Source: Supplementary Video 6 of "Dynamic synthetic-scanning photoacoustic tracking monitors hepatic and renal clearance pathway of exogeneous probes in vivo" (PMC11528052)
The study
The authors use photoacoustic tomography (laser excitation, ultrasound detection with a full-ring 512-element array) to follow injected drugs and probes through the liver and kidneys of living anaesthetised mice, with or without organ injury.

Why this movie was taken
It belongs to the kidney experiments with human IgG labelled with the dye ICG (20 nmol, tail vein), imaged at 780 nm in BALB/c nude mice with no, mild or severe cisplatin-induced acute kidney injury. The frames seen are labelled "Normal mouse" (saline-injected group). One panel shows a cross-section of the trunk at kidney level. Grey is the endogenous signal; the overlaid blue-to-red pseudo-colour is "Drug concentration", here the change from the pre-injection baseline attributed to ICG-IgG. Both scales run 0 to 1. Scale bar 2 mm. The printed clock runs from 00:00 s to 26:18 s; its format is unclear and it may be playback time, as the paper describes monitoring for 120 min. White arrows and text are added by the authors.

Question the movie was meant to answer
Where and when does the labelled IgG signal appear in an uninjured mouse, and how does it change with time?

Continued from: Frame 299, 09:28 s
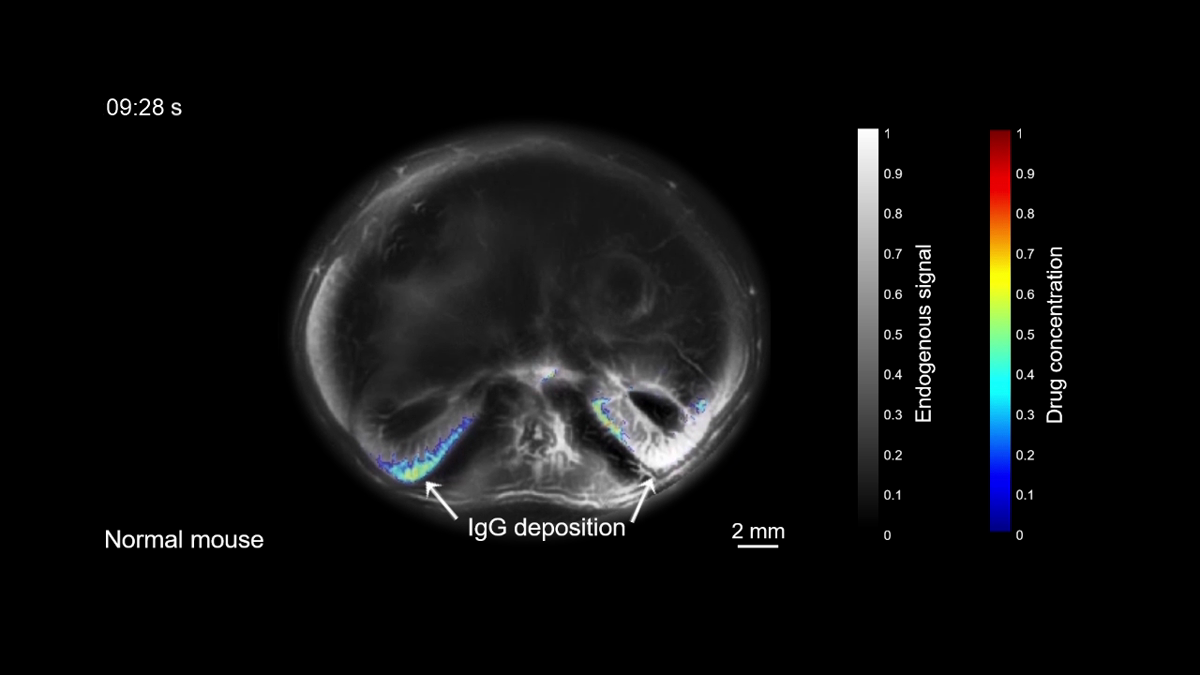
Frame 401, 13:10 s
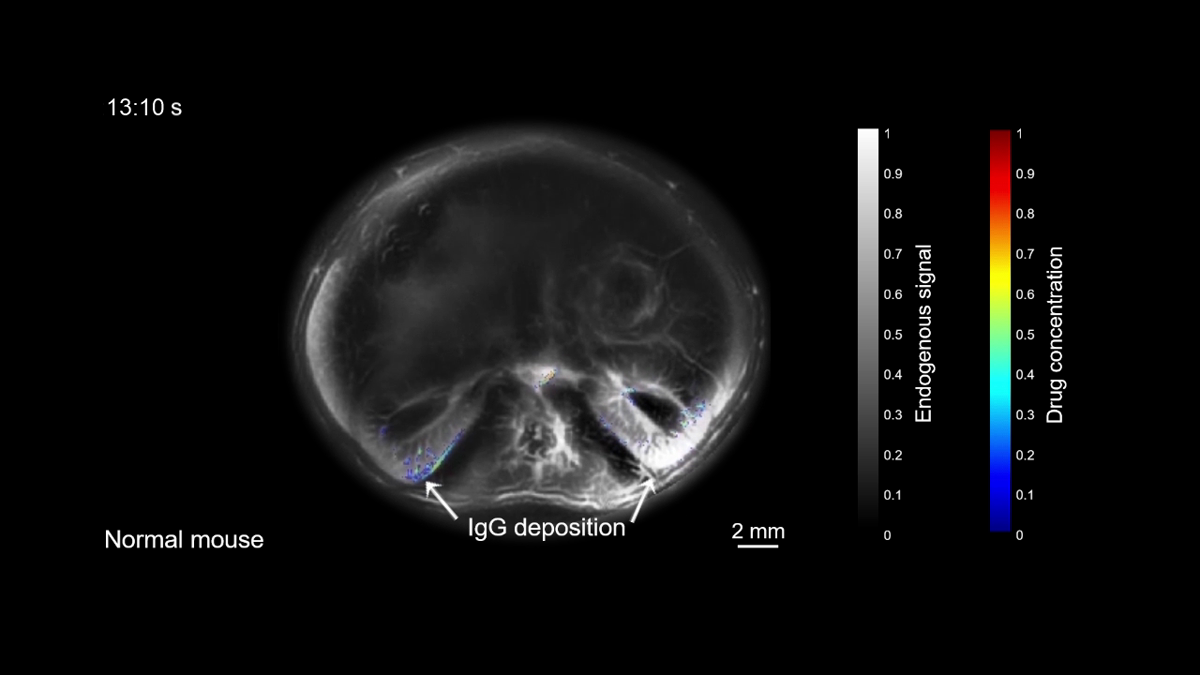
The renal cortex is losing much of its displayable ICG-IgG in both kidneys, so the label the authors call deposited is not stably held at its earlier level. In the dimmer kidney the dorsal band vanishes for a few images at 10:00, 11:04 and 12:10, each time with the trunk excursion that lights the brighter kidney's pocket borders, and once at 11:26 with a smaller displacement. It comes back each time, so these gaps are positional. Between them the band covers about 4.5 mm² at 10:20, 4 at 11:20 and 4.4 at 12:02, then about 2.7 at 12:26 and 1.9 at 13:08, leaving a capsular-side streak with striated specks. The other kidney's medial band fades to sparse low points by 12:20, though a small lateral patch persists.

The loss in resting images from both kidneys is convincing. The great-vessel streak also shrinks, to a few mid-to-high points, so falling blood label may contribute. Washout from cortical tissue, breakdown of internalised conjugate, dye fading or slow plane drift could add to it. The dark pockets show overlay mainly at their borders during excursions, so clearance into urine remains undetected.

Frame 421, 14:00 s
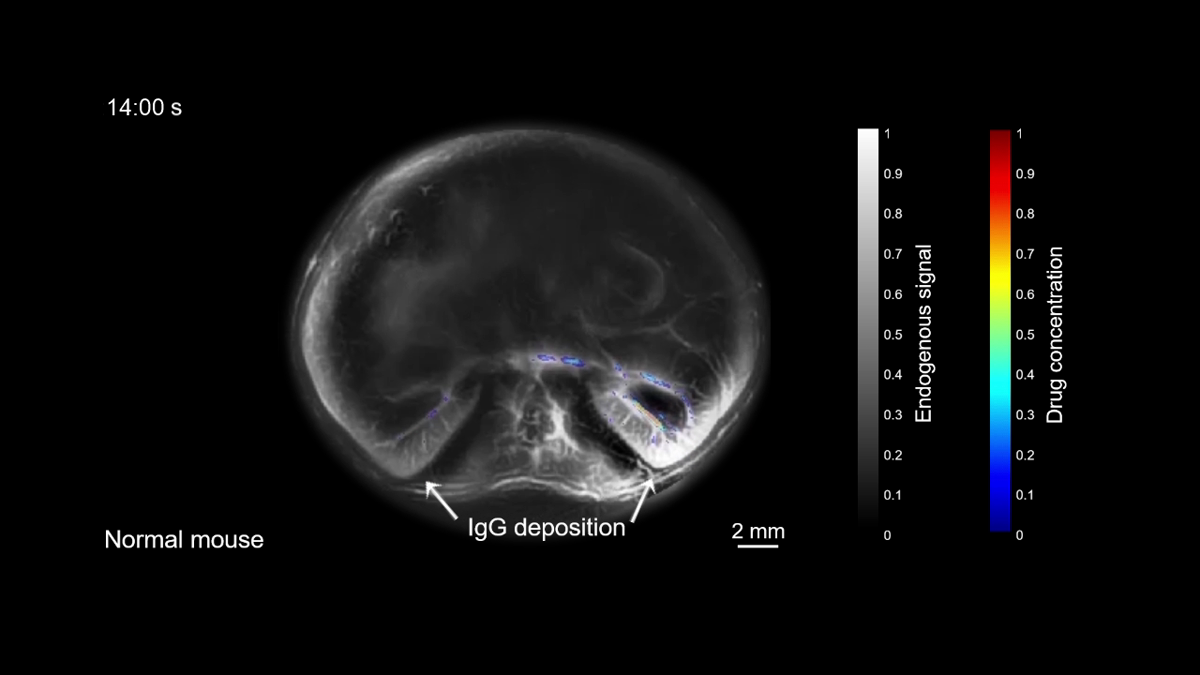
The ICG-IgG distribution changes mainly because the trunk is displaced again, so the abrupt loss from the dimmer kidney's cortex is not clearance. Its dorsal band flickers at low-to-mid values until 13:28, then vanishes as vertebra, gut loop and body wall all change by 14:00. A few low specks remain near its inner border.

In the brighter kidney, overlay again lines the dark pocket, mid-to-high dorsally and low-to-mid along its ventral and lateral rim, as at 04:04, 06:12, 10:00, 11:04 and 12:10. Each time it falls where displacement alone puts blood-rich tissue over dark tissue, so it does not show labelled arcuate vessels. The great-vessel signal becomes a flat band at low values. At 04:04 and 06:12, in this same position, that band was mid-to-high, so blood label has probably fallen.

The bare cortex of the dimmer kidney says nothing against retention, because the same excursion at 10:00 emptied it while the band was strong. Its gradual decline in the resting position remains the better guide. The pocket shows overlay near its borders only, leaving urinary passage undetected.

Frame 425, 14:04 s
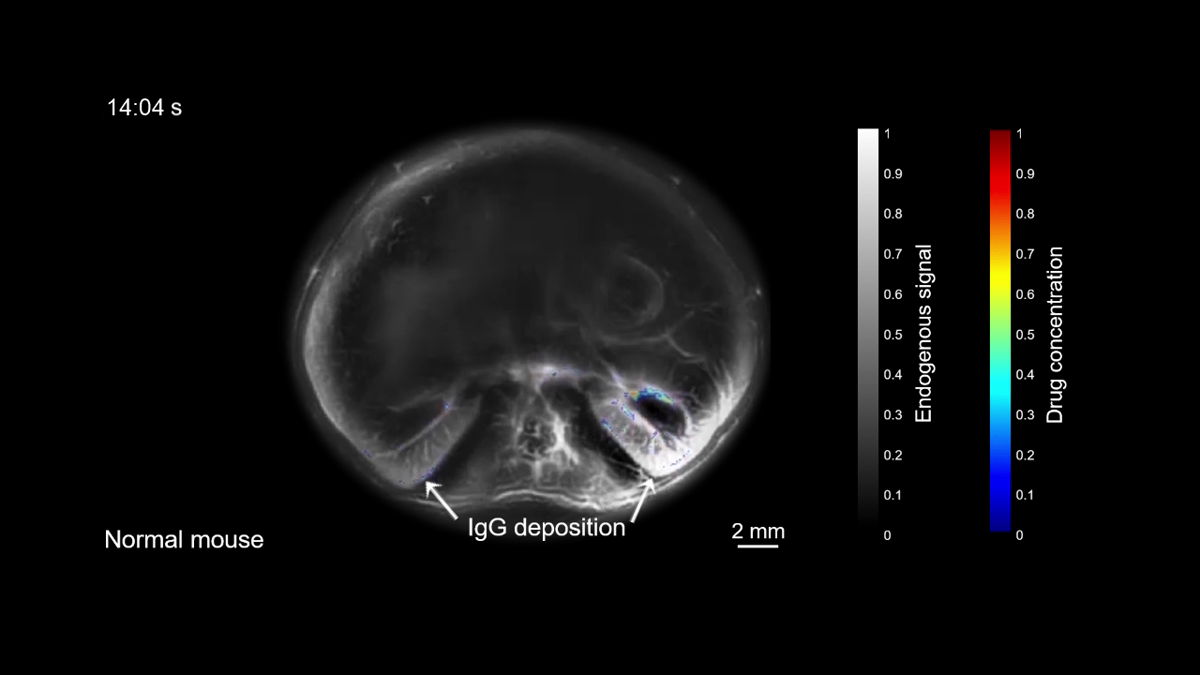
The renal label pattern switches too abruptly to represent antibody moving between vessels. Within four frames, ICG-IgG signal on the pocket's dorsal border falls to short low-to-mid segments, while the ventral rim rises to mid-to-high values, strongest toward the midline. The great-vessel overlay falls to a speck at the same time, and the gut loop and body wall change shape.

The trunk has swung back past its resting position: both kidneys now lie about 0.2 to 0.3 mm dorsal to baseline, where at 14:00 they lay ventral to it. The ventral rim's blood-rich tissue therefore sits where the dark pocket lay before injection, and subtracting that baseline would create positive edge signal there. The switch from dorsal to ventral border as the kidney moves from one side of rest to the other is what misregistration predicts, although a labelled hilar vessel entering the plane remains possible.

Thin low-value specks along the outer edges of both kidneys are equally ambiguous, rather than renewed cortical deposition. Overlay reaches the pocket's margin but not its centre, so it does not demonstrate antibody in urine.

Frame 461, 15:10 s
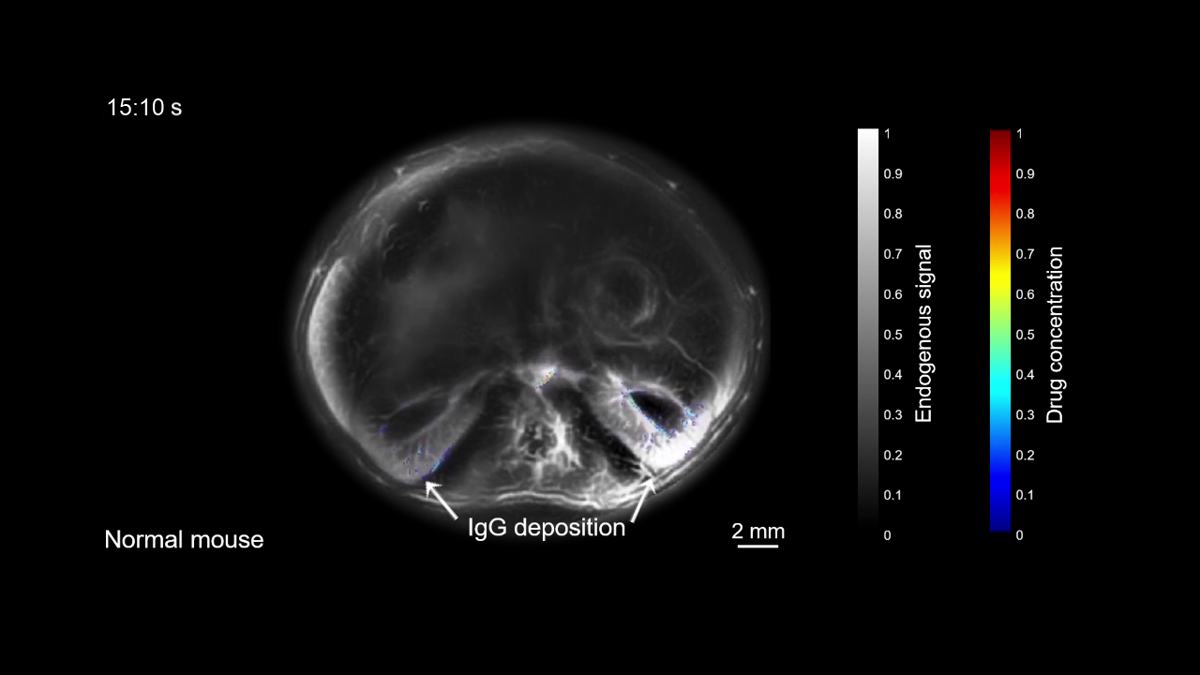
The great vessels still carry some ICG-IgG, so its near-disappearance at 14:04 was positional rather than a fall in blood antibody. By 14:10 the trunk has settled; the midline streak returns, reaches mid-to-high values by 14:16 and persists, though it is small. The strong signal on the pocket's ventral rim vanishes in the same shift, as expected of a subtraction edge.

With the anatomy then nearly steady, low-value label extends along the brighter kidney's dorsal pocket border and lateral end, mostly by 14:28, with specks entering adjacent striated parenchyma. That gradual spread at rest could mark label in blood vessels of the inner parenchyma or retained by nearby tubules, but the line lies on the edge most sensitive to displacement, so slow drift remains possible.

The dimmer kidney regains a flickering low-to-mid streak and specks in its dorsal cortex, much as at 13:10. Its signal remains far below that of 09:10, consistent with partial loss. The pocket's interior still shows no evidence of labelled urine.

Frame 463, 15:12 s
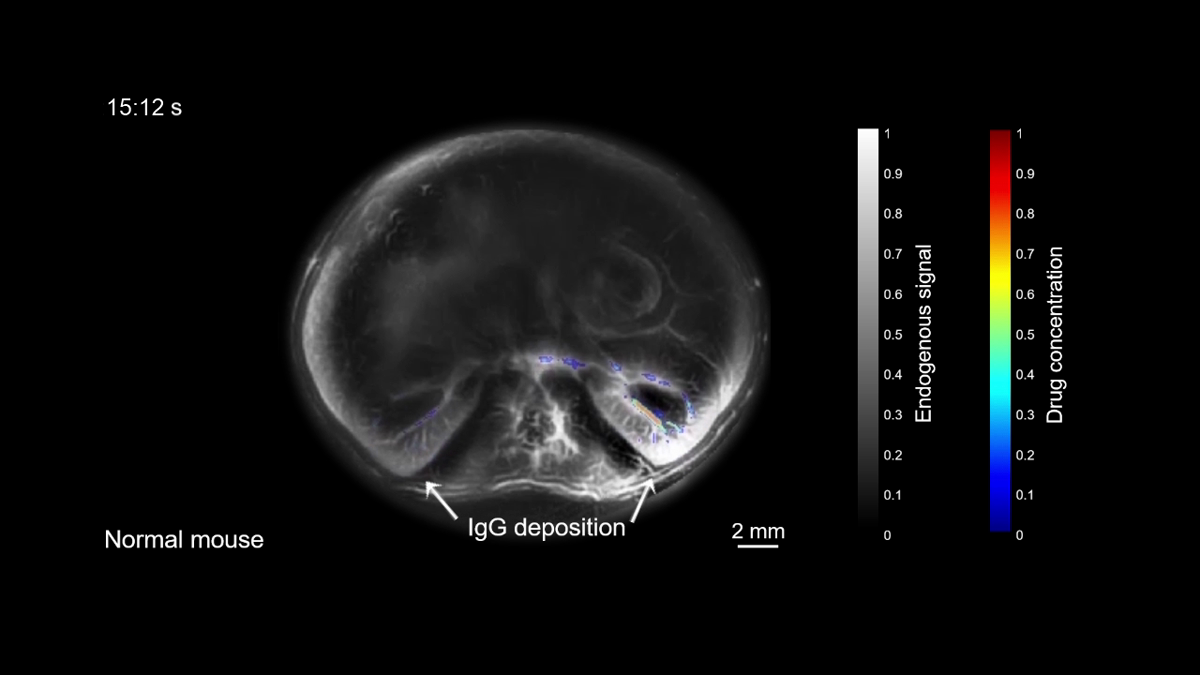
The labelled blood has not redistributed between kidney compartments in two frames; the trunk has made another excursion, and the ICG-IgG overlay follows. Gut loop, body wall and both renal outlines change together, and the pattern of 04:04, 06:12 and 14:00 returns. The great-vessel streak becomes low-value patches reaching toward the brighter kidney, whose pocket gains a mid-to-high dorsal border and low patches along its ventral rim.

In the dimmer kidney, label leaves the outer cortical edge and appears as a faint line on its pocket's dorsal border. Both kidneys have moved about 0.2 mm outward and 0.25 to 0.4 mm ventrally, and these paired borders are where that movement puts blood-rich tissue over dark tissue. Vessels between cortex and medulla are therefore not needed to explain them.

Every such excursion has also emptied the dimmer kidney's outer cortex, even at its peak, so the loss of the streak tells nothing about retention. The midline patches are far weaker than in the first two excursions, which fits less label in the blood. Overlay in the brighter kidney's pocket is low and spreads from its border, so labelled urine remains undemonstrated.

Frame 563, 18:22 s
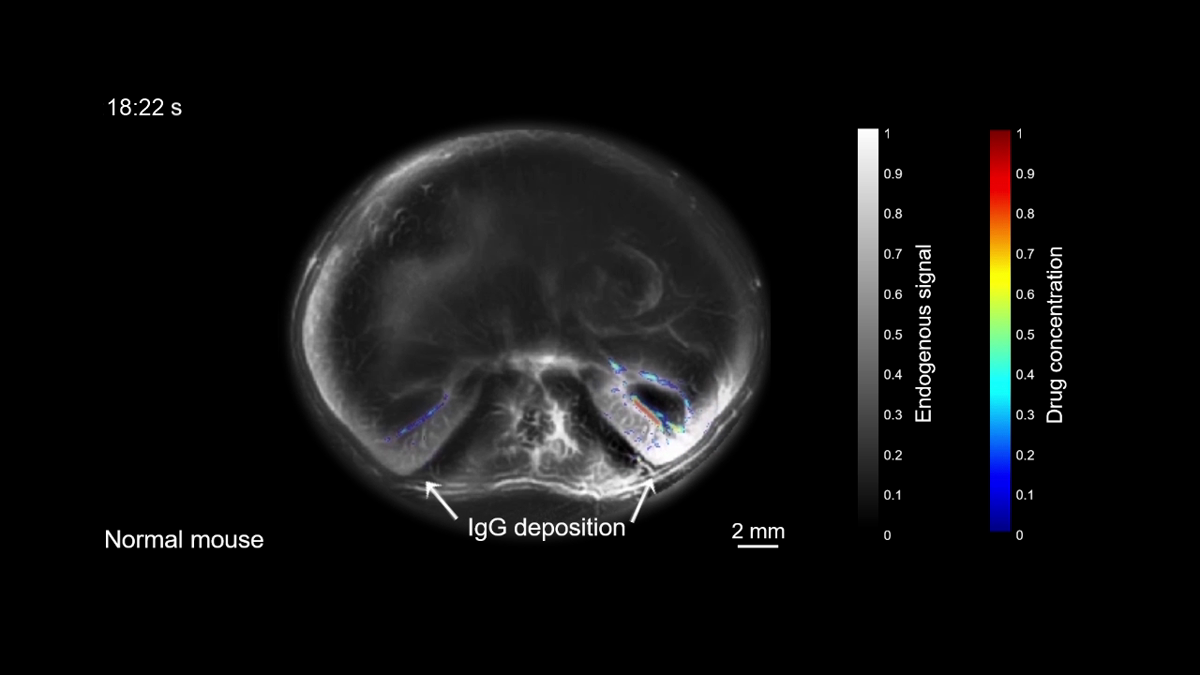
The great vessels lose their displayed ICG-IgG while the kidneys keep a low, patchy signal, a pattern that fits label leaving the blood but partly remaining in renal tissue. In resting images the midline streak of 15:10 is absent from 15:20 through 18:20. In the displaced position the low patches of 15:12 are also gone at 16:28 and 18:22, so the fall does not depend on position.

In resting images specks increase along the dimmer kidney's cortical striations, from a few at 15:08 to a moderate scatter at 16:20 and 17:10 to 18:04. They also increase around the brighter kidney's pocket, at its medial and lateral ends, up to about 17:26; both kidneys then drop back by 18:20. These sites lie inside parenchyma, so small vessels or retention by tubule cells are both possible.

The bright borders at 16:28 and 18:22 are excursion edges. They cover no more of the brighter kidney than at 06:12, so they do not show growing retention. Intact IgG normally circulates for days, so the midline loss may reflect a near-threshold signal or hepatic removal of conjugate or freed dye. The pocket is overlaid mostly near its borders, which does not show labelled urine.

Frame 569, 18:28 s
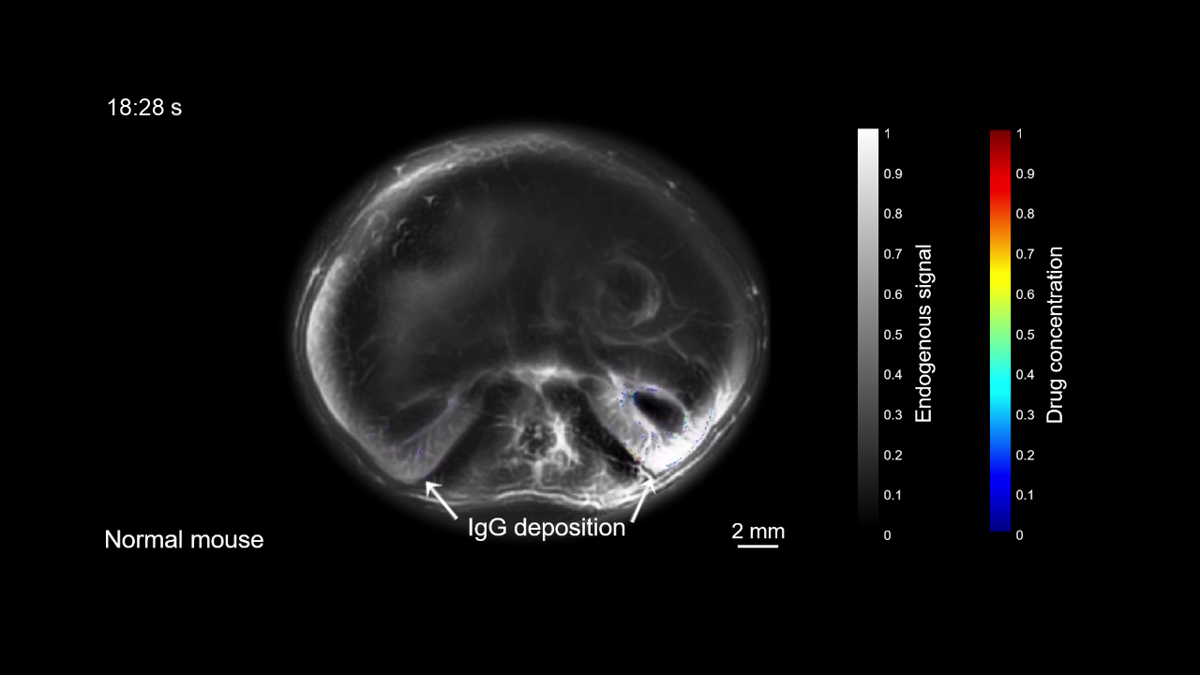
The kidneys cannot clear or move antibody this abruptly, so these changes mainly reflect the trunk moving back from its excursion. By 18:24 the brighter kidney's strong dorsal pocket border breaks into short segments, a low-to-high patch appears at the pocket's medial end, and fine specks line its outer cortex. This holds through 18:26. By 18:28 gut loop, body wall and renal outlines are back at rest, leaving mostly low specks around the pocket and outer edge. The dimmer kidney's border line lasts through 18:26, then thins to faint points in striated parenchyma.

The kidneys pass through a different intermediate position at 18:24, so a different set of edges is expected, and the high medial patch and the mid-to-high spot at the lateral end of the midline vascular tissue belong to that position alone. The spot could be a renal vessel entering the plane, but two frames away from rest do not show label back in the blood.

Lower specks at the pocket's medial end were present at rest before the excursion and are still there at 18:28, so that site keeps some signal whatever the high patch means. None of this demonstrates labelled urine.

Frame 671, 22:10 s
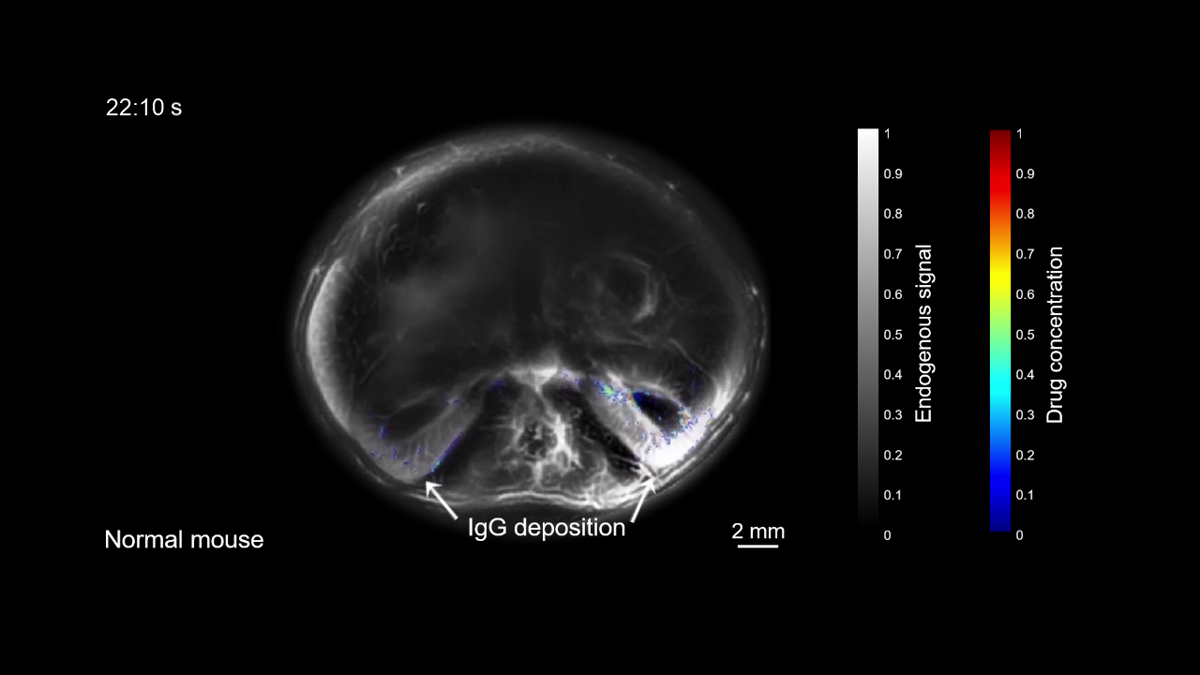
The kidneys hold patchy ICG-IgG, or dye freed from it, which flares and falls back while the great vessels stay almost uncoloured. In the brighter kidney, label gathers at the pocket's medial end by 19:06 to 19:14, then around its lateral end, along its inner cortex and over part of the pocket itself, covering most by 20:14. In the dimmer kidney, low specks fill the outer cortex for an image or two at a time, at 19:18, 19:28 to 20:04 and again at 22:00, with little between. Such brief flares cannot be deposition and clearance; a signal hovering at the display threshold is more likely.

An excursion from 20:16 brings back the pocket borders. At rest again by 20:24 the brighter kidney carries about a third of its 20:14 signal, but the medial cluster remains and strengthens by 22:04 to 22:10. From 19:22 low patches also lie between that cluster and the midline, along the likely course of the renal vessels. A site that persists at rest and points toward the hilum could be labelled blood there or retention in parenchyma, perhaps in tubule cells.

Low overlay covers about a third of the pocket's interior at 20:12 to 20:14 and less afterwards. Values this low in a dark space could be error, so labelled urine remains undemonstrated.

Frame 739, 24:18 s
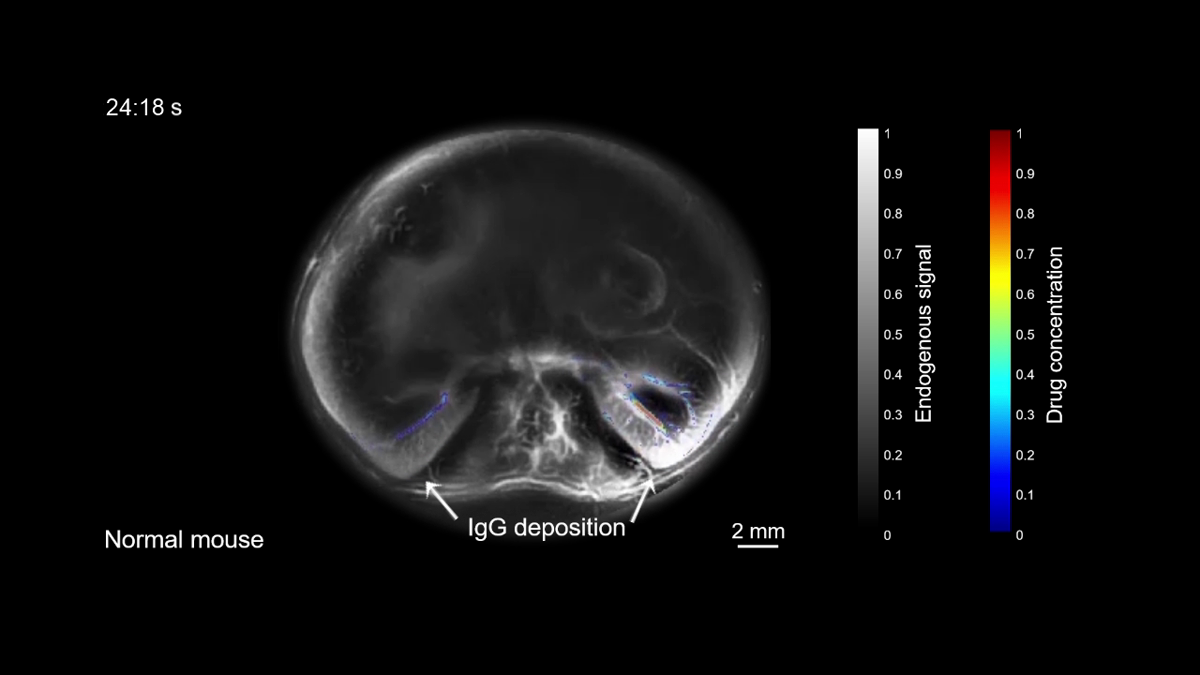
The kidneys show no clear net gain or loss of ICG-IgG, or freed dye, which suggests a low, patchy plateau. A trunk excursion at 22:22 to 22:26 brings back the pocket borders. In the resting images on either side the brighter kidney keeps its medial cluster and, less steadily, its lateral-end label at low-to-mid values. Low patches between the cluster and the midline become more extensive by 23:26 to 24:04, which makes labelled blood in renal vessels at the hilum a reasonable alternative to retention by tubule cells; a fixed subtraction error is not excluded. The great vessels themselves stay almost bare. The dimmer kidney's specks thin by 23:02, flare at 24:00 to 24:02 and are nearly gone by 24:08, so sustained deposition there is weakly supported.

A thin line begins on the pocket's dorsal border by 23:26 and lengthens by 24:08, before the trunk visibly shifts at 24:16. This could be real label, though it lies on the edge most sensitive to subtle drift. By 24:18 the excursion has returned, with paired border lines in the two kidneys much as at 18:22; these abrupt changes are positional.

Low overlay over the pocket's interior fades by 23:04, covers about a quarter of it at 23:24 to 23:28 and falls again by 24:08. Such a fluctuating, lowest-value signal does not demonstrate labelled urine.

